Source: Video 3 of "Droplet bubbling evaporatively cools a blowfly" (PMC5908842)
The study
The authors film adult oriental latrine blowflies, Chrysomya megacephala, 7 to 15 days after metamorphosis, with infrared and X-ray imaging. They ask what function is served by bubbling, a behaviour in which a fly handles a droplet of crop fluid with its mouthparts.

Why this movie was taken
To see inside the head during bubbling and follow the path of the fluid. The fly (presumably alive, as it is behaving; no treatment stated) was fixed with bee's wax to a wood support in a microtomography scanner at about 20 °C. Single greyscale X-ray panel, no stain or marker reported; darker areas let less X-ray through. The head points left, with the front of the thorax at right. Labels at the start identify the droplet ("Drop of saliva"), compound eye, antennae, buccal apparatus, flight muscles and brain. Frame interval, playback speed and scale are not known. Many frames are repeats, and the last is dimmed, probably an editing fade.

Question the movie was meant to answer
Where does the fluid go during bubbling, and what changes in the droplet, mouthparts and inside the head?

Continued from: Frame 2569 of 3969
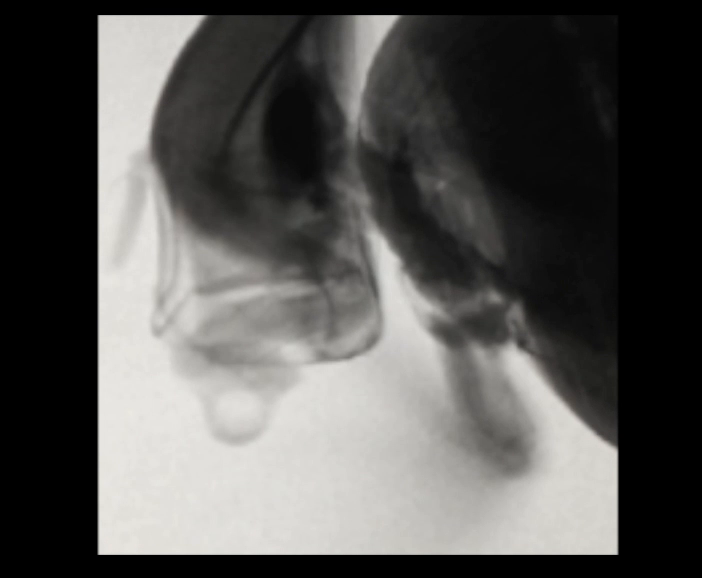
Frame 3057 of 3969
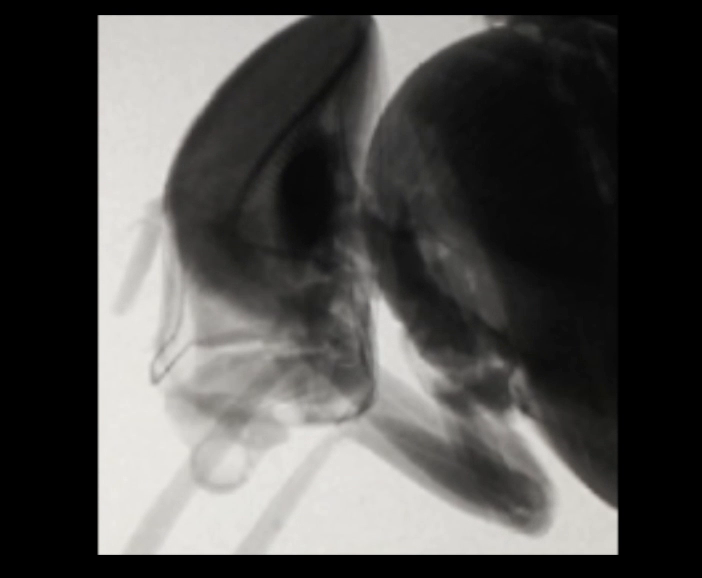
The fly's head fills and clears internally again while its forelegs repeat quick sweeps between held postures. Early on a dense, rounded body forms just below the brain. It fades to pale pockets while the legs are held forward and still, and the pale patch behind the neck brightens strongly as it goes. This is probably the foregut filling and emptying, with thoracic air sacs yielding to the displaced volume; a shift of blood between thorax and head would also couple the two. By the end, with legs again at rest, the region below the brain is darkening once more.

The femora swing forward beneath the head, then the legs open out with the knees apart, and a last sweep brings them forward again. This cycling fits searching for a foothold or struggling. Midway, head, thorax and legs sink together with leg angles unchanged, so the support or stage probably moved.

The drop does not visibly grow or shrink with the internal change. It stays a bubble in a thin rim with a small liquid base, so the mouthparts show neither release nor intake. A lobe beside the bubble at the end may be a labellar lobe or liquid seen from another angle.

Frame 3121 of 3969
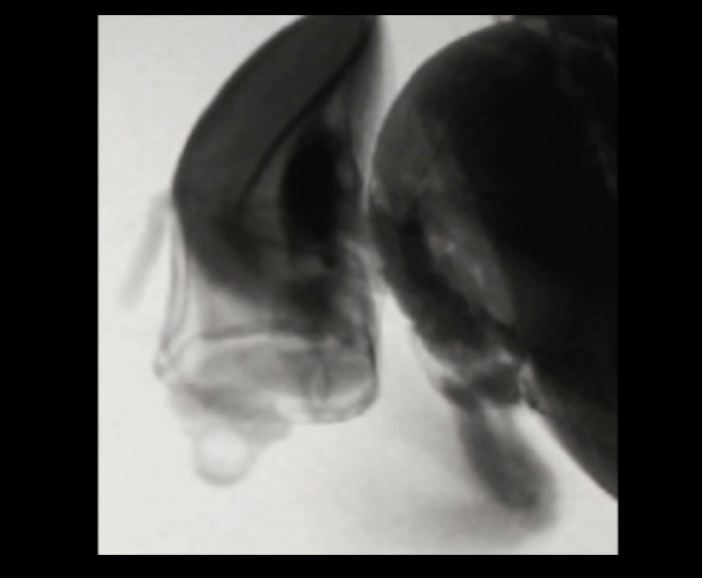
The fly fills a dense body just below its brain while it holds otherwise still, then sweeps its forelegs. For most of the interval the bent legs, face and drop barely change, yet a rounded dark mass becomes steadily larger and darker beneath the brain, under a paler pocket. The eye's density stays the same and the legs do not reach this place, so overlap and head angle do not explain it. Liquid expanding the foregut is the likeliest reading, in line with the authors' legend; blood packing around collapsing air sacs is an alternative, as the pale patch behind the neck is dim at the same time. Whether liquid comes from the drop or forward from the crop is not shown, because the drop does not measurably change.

Late on, the femora and tibiae smear away from beneath the head while the coxae stay visible, blurred mainly toward their tips, and the head narrows slightly. The dark mass stays through this sweep while the lower head clears, which separates the two: lower-head mottling follows legs and head angle, but the dense body does not. The lobe beside the bubble merges into a broad, sloping base, so it was probably the same liquid or labellum at another angle.

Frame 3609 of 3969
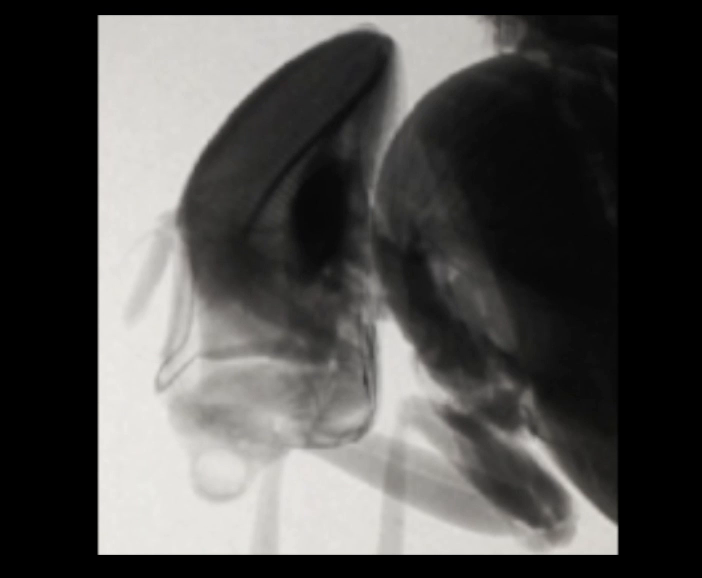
The fly empties the dense body below its brain early in this interval, then holds its drop through two more foreleg sweeps. The dark mass is still present as the legs finish sweeping and fold forward, with a tibia crossing the drop, and it fades to pale pockets while they rest. The pale patch behind the neck brightens at the same time. Liquid probably leaves the foregut and relieves the air sacs in both regions; a rearward blood shift could look similar. Its destination is not visible, and the drop does not grow, so nothing shows this liquid coming out at the mouth.

The legs then sweep, hang with both tibiae below the head, sweep again and return to a similar hanging pose. This repetition fits cyclic searching or struggling more than a feeding stroke. The head turns with each cycle, the brain's shadow being longer during sweeps, and the liquid base likewise looks broad in sweeps and shallow in holds, so its thin appearance now is probably a change of view, not drinking.

The thoracic patch slowly dims again later, and the region below the brain becomes somewhat denser, so the two keep changing together without following the sweeps.

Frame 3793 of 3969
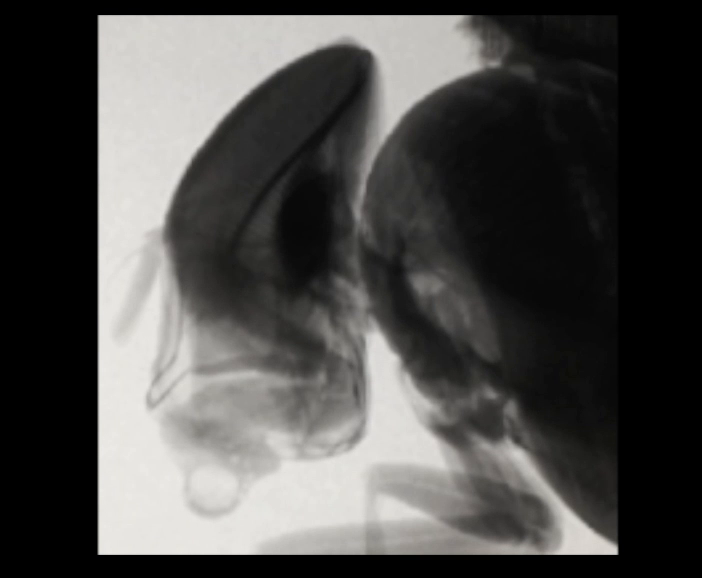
The fly fills and clears the region below its brain once more, across another foreleg sweep and head turn. While the legs hang almost still, a dense body builds just below the brain and the patch behind the neck dims. The legs then smear away from beneath the head in one quick movement and end folded lower, well clear of the drop, yet the dense body remains through the sweep. It clears only in the new hold, when pale pockets below the brain and the patch behind the neck brighten together.

This independence from leg posture points to an internal volume change. The foregut probably fills with liquid and then empties, pressing on nearby air sacs in turn; blood shifting forward and back is the main alternative, and slight rotation could contribute.

The drop keeps its broad base and bubble, and neither grows nor shrinks measurably, supporting my view that its earlier shallowness came from viewing angle or leg overlap. The head moves away from the thorax with the sweep and returns only partly. No liquid is seen moving between the drop and the dense body.

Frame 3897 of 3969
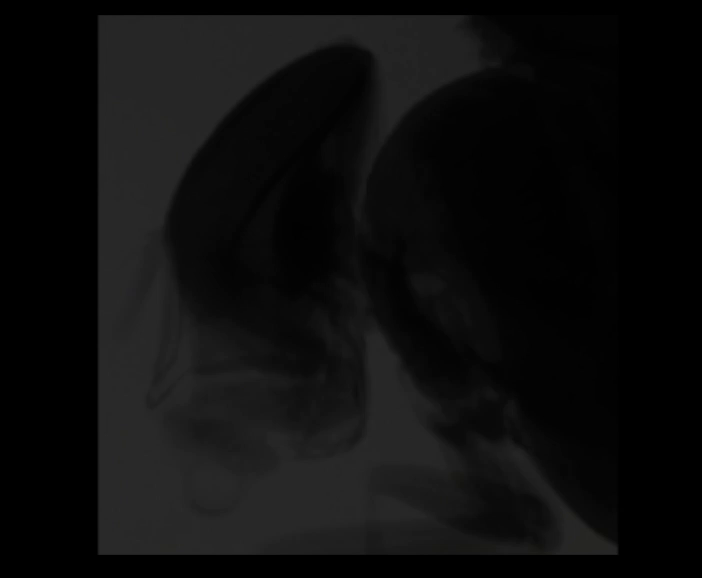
The fly shows no visible change before the movie ends: the drop still hangs from the mouthparts around its probable air bubble, and head, legs and the pale patch behind the neck keep their outlines. The uniform darkening is an editing fade, not denser tissue or incoming fluid. The last view is probably one exposure repeated, so it adds nothing about how long the fly can hold the drop or whether the air sacs stay expanded.

Over the whole movie, the drop lost more than half of its X-ray absorbance gradually and never regrew, until little more than a bubble in a thin liquid rim remained. Two abrupt changes in its outline were head turns that reversed. Repeatedly, a dense body filled and cleared just below the brain while the air-sac patch behind the neck dimmed and brightened in step, probably as the foregut expanded and emptied. Swallowing is therefore a likely cause of the loss, with evaporation also possible. Movement past the brain to the crop was not resolved. Cooling, concentration and enzyme mixing remain untested here, because X-ray absorption does not report temperature or enzyme activity.

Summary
A blowfly can store swallowed liquid in its crop, regurgitate it as a drop at the mouthparts, and draw it back with the cibarial pump. Here the fly already holds a large drop at frame 1, so its release is not seen. The drop shrinks gradually: its X-ray absorbance falls by roughly a fifth to a quarter between about frames 800 and 1240, and by more than half by about frame 2465. It then changes little and never regrows, leaving a thin liquid rim around a probable air bubble. Two abrupt changes in its outline, at frames 1296 to 1369 and 2150 to 2250, are head turns that reverse. A dense body repeatedly fills and clears just below the brain. It is clearest near frames 930 to 1040, 2590 to 2650, 3030 to 3220 and 3640 to 3770, with possible weaker episodes near 700 to 780 and 1850 to 1950. Foreleg sweeps alternate with holds from about frame 620, often with head turns. Real durations are unknown because many frames are repeats.

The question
The movie answers the question partly. Liquid leaves the drop slowly, and something dense fills and clears in the head just below the brain. At frames 930 to 1000 and 3060 to 3116 the legs and head are almost still while it fills, so overlap and head angle do not explain it. The authors' legend attributes darkening in this part of the head to expansion of the oesophagus or foregut as fluid moves in and out, and the movie fits that. Return of some liquid to the foregut is therefore likely, best supported near frames 930 to 1040, when filling accompanies loss from the drop. The later fillings occur without a measurable change in the drop, so they could instead be liquid moving to and from the crop, or blood and air-sac shifts. Evaporation could also shrink the drop; in carrion-feeding blowflies bubbling is thought to remove water from the meal (PMC9500719). Facial darkening in the turned pose is not incoming fluid. Passage through the brain to the crop is not resolved, renewed expansion of the drop is not shown, and cooling cannot be tested here.

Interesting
A pale sphere stays near the drop's tip from frame 1 to the end at nearly constant size, even as liquid is lost. It is probably trapped air, which could add evaporating surface or simply be swallowed air. Confidence is fairly high that it is air, low for any function. Phase-contrast X-ray with simultaneous thermal imaging could compare drops with and without bubbles.

The dense body below the brain and the pale patch behind the neck change in opposition: the patch dims as the body fills and brightens as it clears, near frames 930 to 1100, 2590 to 2690, 3030 to 3260 and 3640 to 3790. An expanding foregut may compress air sacs, or blood may shift between thorax and head, which could also carry heat. Confidence is high in the coupling, moderate to low in its cause. A contrast agent in the meal, with heartbeat recorded alongside two-angle X-ray, would separate these.

Foreleg sweeps and head turns recur together, for example at frames 1296, 2129, 2569 and 3121. They may share a motor program for struggling, foothold searching or grooming. Confidence is moderate in the coupling, low in its purpose. Giving the fly a foothold while recording neck and leg muscles would help separate these.

